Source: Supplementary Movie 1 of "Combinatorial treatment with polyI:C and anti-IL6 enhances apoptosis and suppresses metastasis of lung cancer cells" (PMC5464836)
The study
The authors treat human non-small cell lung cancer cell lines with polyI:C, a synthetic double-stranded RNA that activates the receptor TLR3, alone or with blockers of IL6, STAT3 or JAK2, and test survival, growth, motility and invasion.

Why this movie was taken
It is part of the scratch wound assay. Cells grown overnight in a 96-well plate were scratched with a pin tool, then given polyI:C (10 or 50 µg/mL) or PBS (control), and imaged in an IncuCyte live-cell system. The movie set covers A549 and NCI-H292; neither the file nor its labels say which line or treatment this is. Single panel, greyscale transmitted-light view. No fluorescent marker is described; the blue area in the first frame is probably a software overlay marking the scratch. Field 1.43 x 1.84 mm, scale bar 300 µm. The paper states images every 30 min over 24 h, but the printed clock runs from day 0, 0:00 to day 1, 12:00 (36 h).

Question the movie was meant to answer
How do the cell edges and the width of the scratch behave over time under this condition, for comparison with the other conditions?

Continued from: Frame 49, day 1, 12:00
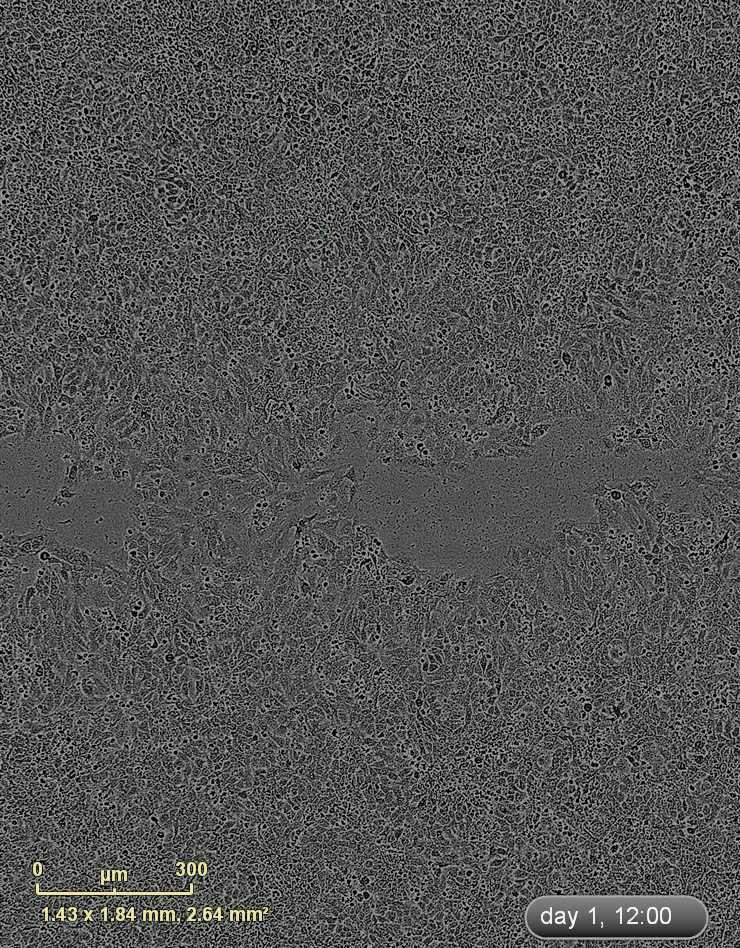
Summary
A confluent sheet of lung cancer cells, losing a strip about 700 µm wide, closes the gap mainly by collective movement. Cells stay joined to their neighbours, so leaders probably crawl by actin-driven lamellipodia and pull followers through junctions; crowding and division may add push, but no molecule is labelled. Movement starts without a visible pause, and no wave of single cells leaves either edge. Stranded survivors on the bare surface are taken into the sheet. A wedge on the lower side leads from about 9:00 to 18:00, tightly packed, then broadens by 21:45 as its cells flatten; neighbouring troughs lag. The opposite front creeps, and by 28:30 spindle-shaped cells lie end to end along it. The two sides meet between about 30:00 and 32:15, forming a bridge roughly 400 µm wide that holds to the end. By visible cells the mean gap is about 265 µm at 24:00, 190 µm at 28:30, 115 µm at 33:00 and 95 µm at 36:00, when two open pockets remain.

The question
The edges advance as cohesive, increasingly uneven fronts, and the mean gap falls by about 86% in 36 h, averaging 8 µm per hour per side, without closing completely. The frames at 0:00, 13:30, 28:30 and 36:00 show this best. Between about 9:00 and 23:15 the overlay takes in apparently bare substrate, so an overlay-based width overstates closure: by roughly 35 µm at 18:00 and 70 µm at 21:45. Two companion movies of the same length and similar-looking cells start at about 650 and 670 µm; their marked gaps are 150 to 160 µm at 18:00, against 325 µm here, and both look closed by about 31:30. This sheet is therefore the slowest of the three. The caption reports that polyI:C slows closure, so this is probably a treated well, but no file names its line or dose, each is a single well, and nothing here tests TLR3 or the IL6–JAK2–STAT3 pathway.

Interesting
1. The wedge grows from the one lower bulge that held cells at 0:00, and by 9:00 a packed block of cells stands behind it, with flatter patches beside it. In other epithelia, followers pull on future leaders before these stand out (PMC6110746), so the packed block may have chosen the leaders; a scraping accident could also do it. Confidence is moderate, from one wound. Test: cut patterned edges, track nuclei, and measure traction.

2. Until about 24:00 the wedge's tip leads and the concave troughs lag, whereas in small, damage-free gaps concave edges advance faster and carry the strongest actomyosin cables (PMC4510701). Crawling may therefore dominate here, with any cable confined to places such as the straight row of spindle-shaped cells at 28:30, no longer distinct after contact. The alignment is clear; the cable is a guess. Test: live actin and myosin reporters, with laser cuts or blebbistatin.

3. Round, strongly outlined cells roughly double in the upper sheet by 2:15 to 3:00, then fall below their starting number by 9:00. One companion shows a smaller rise and the other none. This could be transient stress or loosened adhesion, perhaps from wounding or treatment. Confidence is low, since focus may have shifted. Test: caspase-3/7 and membrane dyes with autofocus, with and without scratching and polyI:C.

